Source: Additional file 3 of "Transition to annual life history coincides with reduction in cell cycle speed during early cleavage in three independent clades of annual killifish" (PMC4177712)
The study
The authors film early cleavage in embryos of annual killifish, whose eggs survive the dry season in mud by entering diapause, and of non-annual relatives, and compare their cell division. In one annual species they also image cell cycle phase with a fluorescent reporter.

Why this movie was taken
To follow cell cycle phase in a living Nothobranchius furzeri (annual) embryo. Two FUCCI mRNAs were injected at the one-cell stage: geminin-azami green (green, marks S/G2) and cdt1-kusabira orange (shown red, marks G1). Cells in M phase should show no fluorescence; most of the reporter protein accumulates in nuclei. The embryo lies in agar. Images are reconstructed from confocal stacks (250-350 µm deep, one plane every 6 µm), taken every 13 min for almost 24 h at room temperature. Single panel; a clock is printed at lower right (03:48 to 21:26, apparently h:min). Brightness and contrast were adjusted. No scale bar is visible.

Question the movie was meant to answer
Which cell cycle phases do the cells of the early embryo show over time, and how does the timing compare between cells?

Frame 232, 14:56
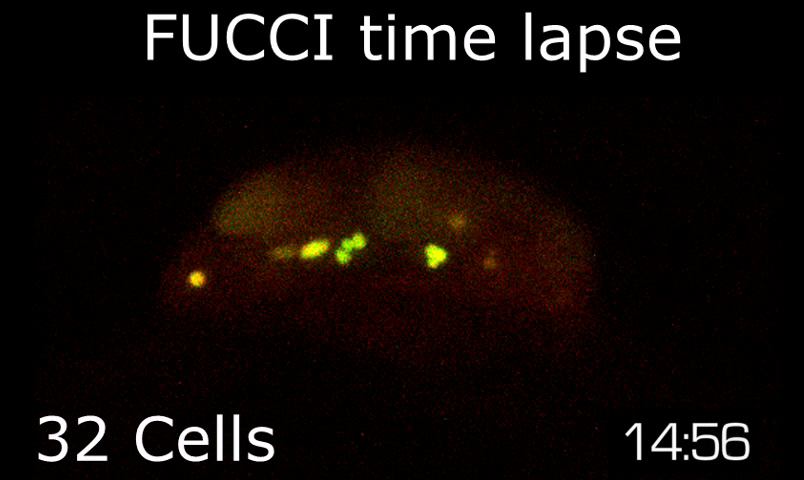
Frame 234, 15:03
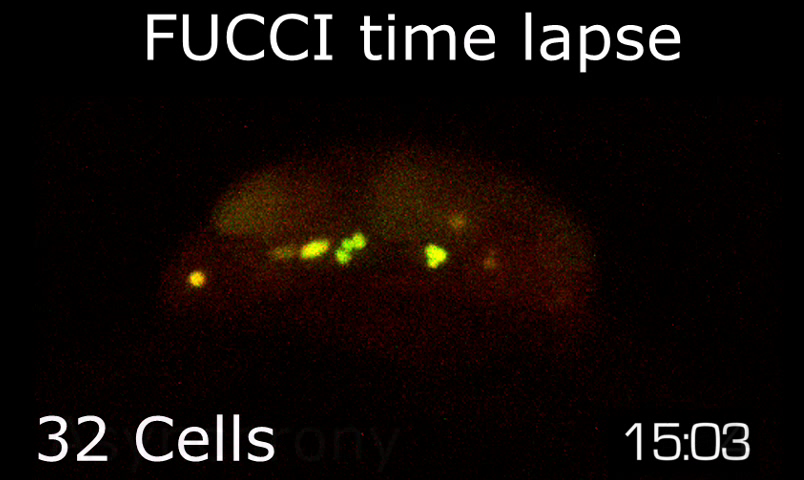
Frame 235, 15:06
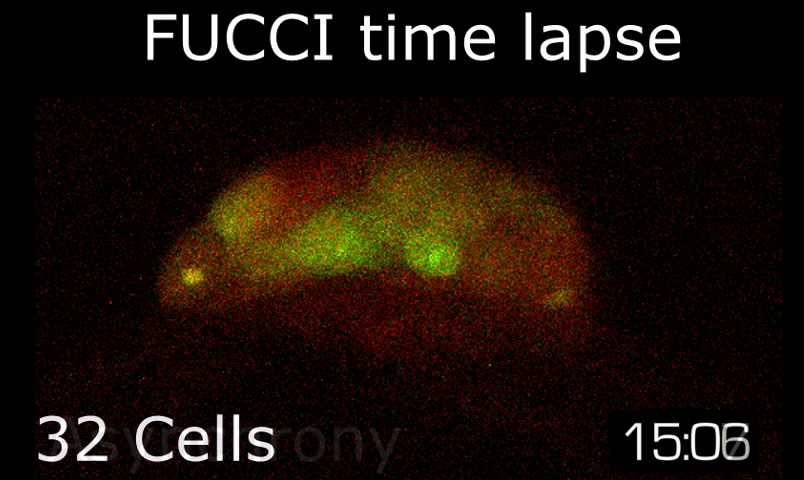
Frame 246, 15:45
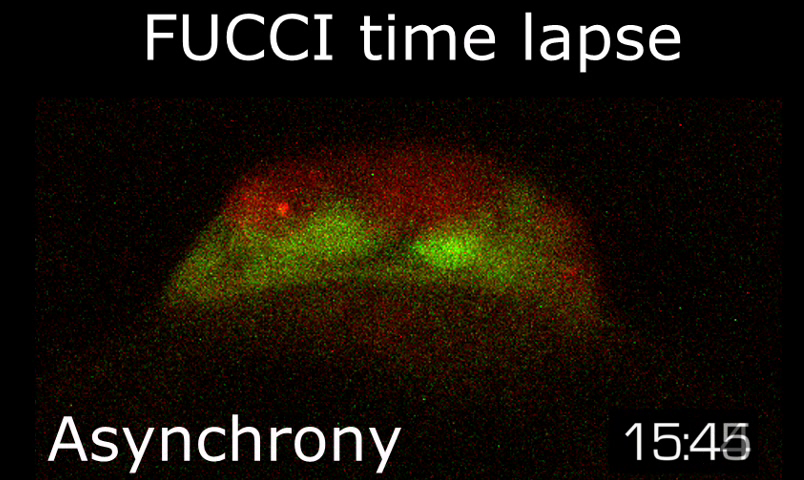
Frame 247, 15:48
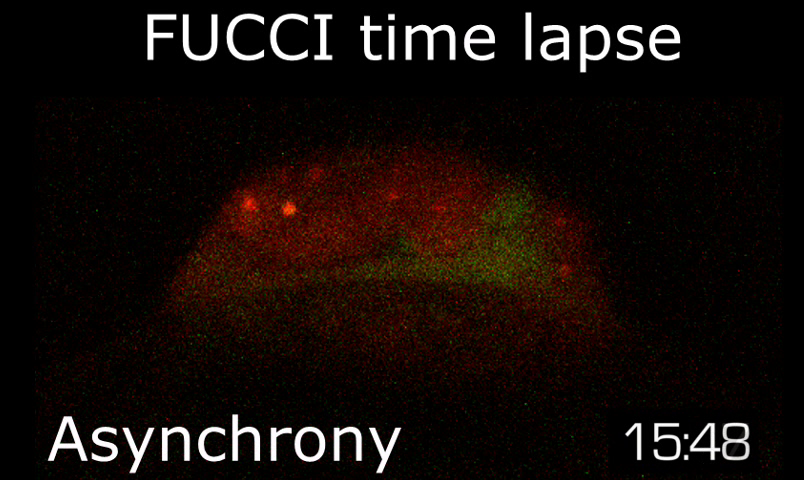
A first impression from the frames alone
A slow-cycling group may descend from one cell with a lobed nucleus. The notes treat the three-lobed nuclei, the two late nuclei (17:39) and the four late nuclei (19:29 on) mostly as separate events. By position they form a nearly continuous series. The three-lobed nucleus disperses by 15:06. That cell is the brightest geminin-filled cell at 15:34-15:45. Two nuclei straddle its position at 16:05, stay adjacent through 17:39, and disperse only by 18:20 into two discs. Four small nuclei in two pairs then occupy those places and stay intact to the end. The inferred intervals are about 3.2 h and then at least 3 h, while the upper flank took about 2.1-2.3 h until its last round. Before the lobed stage, the probable precursor (a central nucleus at 12:31) was not late. Slowness therefore seems to arise at the 32-cell stage and then be inherited. A nuclear assembly or segregation fault that delays later cycles would fit, but another lobed nucleus in the row does not clearly give late cells, so lobing alone is not sufficient.

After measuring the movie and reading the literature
One early cell founds a late-dividing family
In one killifish embryo, a single cell at about the 32-cell stage very probably gave two and then four descendants that all entered division later than their neighbours; whether they inherit a slow cycle or only keep a delay is unsettled, and the founder's lobed nucleus does not by itself explain it.

The first reader proposed that the late nuclei are one family, founded by the cell with the lobed nucleus, and that slowness began there and was inherited. The family is well supported; inherited slowness is not established. All of this is one family in one embryo. Tracking in depth, other FUCCI embryos and the next division of the late cells are not available, and cause is untested.

The movie holds a new stack about every 14 minutes. The lobed nucleus disperses between 14:52 and 15:05, leaving a compact green cell. At 16:01 two nuclei appear together on either side of its place, their two colours rising almost identically. Both persist to 18:05, when most of the cap has divided, and disperse in the same stack. Two pairs take their places, and all four are intact at 21:05, the last real stack. The nearest rival nucleus appears one stack earlier and divides with the top cells. Descent remains inferred from position and timing; disc volume is too rough to prove it.

The first delay is real: 3.2 h between dispersals, against 2.3-2.5 h in three of three comparison areas. The extra time is spent with an intact nucleus. The second round is weaker. The neighbours lengthen to 2.75-3.2 h themselves, the family gives only more than 2.75 h, and its visible-nucleus time (1.6 h and running) does not exceed that of two comparison nuclei (1.4 and 1.6 h). A kept lag would look the same. Figure 6L, at 21:40, appears to show the four still undispersed, making more than 3.3 h. Green also took 4-6 stacks to equal red in six of six late nuclei, against 2-3 in three of three others. Yet the pair was not unusually red among all nuclei at the time.

Lobing is a poor cause. Of two clearly lobed nuclei, one was followed by late cells; the other, at least as lobed by shape, was not. Size is a candidate only: the late cells' discs were smaller than three of three others in that round, some perhaps merged. Small cells cycling slowly is known elsewhere.

The paper reports asynchrony but follows no cell. In medaka, one early cell had still earlier daughters, and unequal cell volumes are common. What is left as new is a late line, in an annual killifish, with its first delay in interphase. The bright-field movies cannot test it. The next step is to track the stacks of all five experiments, asking whether volume, position or lobing predicts the next interval.

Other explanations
1. Kept phase lag after one long cycle, no inherited rate: 0.45. For: neighbours lengthen to about 3 h; no excess interphase within the movie in the second round. Against: Fig 6L; slow green build-up in 4 of 4 granddaughters (different stacks, so display scaling may contribute).

2. Nuclear assembly or segregation fault (lobed nucleus) delaying later cycles: 0.12. For: the founder is lobed, and its descendants' nuclei are small. Against: the founder itself was not late; by solidity it is not the most lobed (0.82-0.90 against 0.75-0.86 for the nucleus at 343-360,245 in frames where that is not split); that neighbour dispersed with it, and the cells in its place divided on time. Several other nuclei have 2 or more sub-peaks, some from overlap. So of 2 clearly lobed nuclei, 1 was followed by late cells. Lobed nuclei are usual in large fish blastomeres (established knowledge, not confirmed by my searches).

3. Positional wave, centre before rim or yolk side: 0.25 as contributor. For: top cells lead by 1-2 stacks. Against: the same-row neighbour was on time. Depth unknown.

4. Reporter load or light exposure: 0.15. For: brightest discs, and geminin loads the mitotic degradation machinery. Against: the long part is interphase; the equally bright mother was on time.

5. Unrelated mothers overlapping in projection: 0.15. Against: synchrony of the pair.

6. Repeated frames or scaling: excluded as a cause of the dispersal times (distinct stacks to frame 339, neighbours cycle in the same frames). Scaling is not excluded for ratios compared between stacks.

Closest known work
Nearest, opened: PMC3131289 (medaka, Kraeussling 2011). Same: asynchrony starts at divisions 5-6; in one tracked line a cell one time point early had daughters two time points early, so timing offsets pass down; cell volumes differ up to 2.69-fold at 4 cells. Differs: an early line, read as centre-to-rim position; no FUCCI, no lobed nuclei, a non-annual species.
Left as new: a late rather than early line, in an annual killifish, with the delay placed in interphase in its first round.

PMC4177712 (source; opened): asynchrony only in general.
PMC6842169 (later killifish FUCCI; opened in passages): signal too weak before 70% epiboly; no cleavage lineages found.
PMC4309120 (C. elegans; opened in passages): smaller cells cycle more slowly, and it cites the same in Xenopus after the midblastula transition; not fish.
PMC5554259, PMC5505860 (Xenopus): abstracts only, not opened.
Searches for lobed or karyomere nuclei in fish cleavage gave nothing on point.

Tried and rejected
Global drift from nuclear positions: too many noise detections to trust, so links rest on local positions.

Automated matching of the lobed nucleus failed in frames 219-231 because lobes count as separate peaks; the tracked point was used.

"Late nuclei have low green at any moment": not so for the pair, which is mid-distribution. Kept only as time from appearance to equal colours.

"Mitosis is prolonged": disc stages last about equally (3-4 stacks).

"Second interphase is longer, shown by the movie": not shown (1.6 h and still running, against 1.4 and 1.6 h).

"Founder is the most lobed nucleus": not supported by solidity; it is the largest in 3 of 4 stacks.

Volume conservation as proof of descent: 1.2 or 0.8 by method, too loose.

Top-centre track slipped at frame 255 and was not used for its time course. Area-based disc size merged touching cells at 15:19-15:33; half-maximum radius replaced it. The neighbour value at frame 275 (23 px) still contained a nucleus and was ignored.

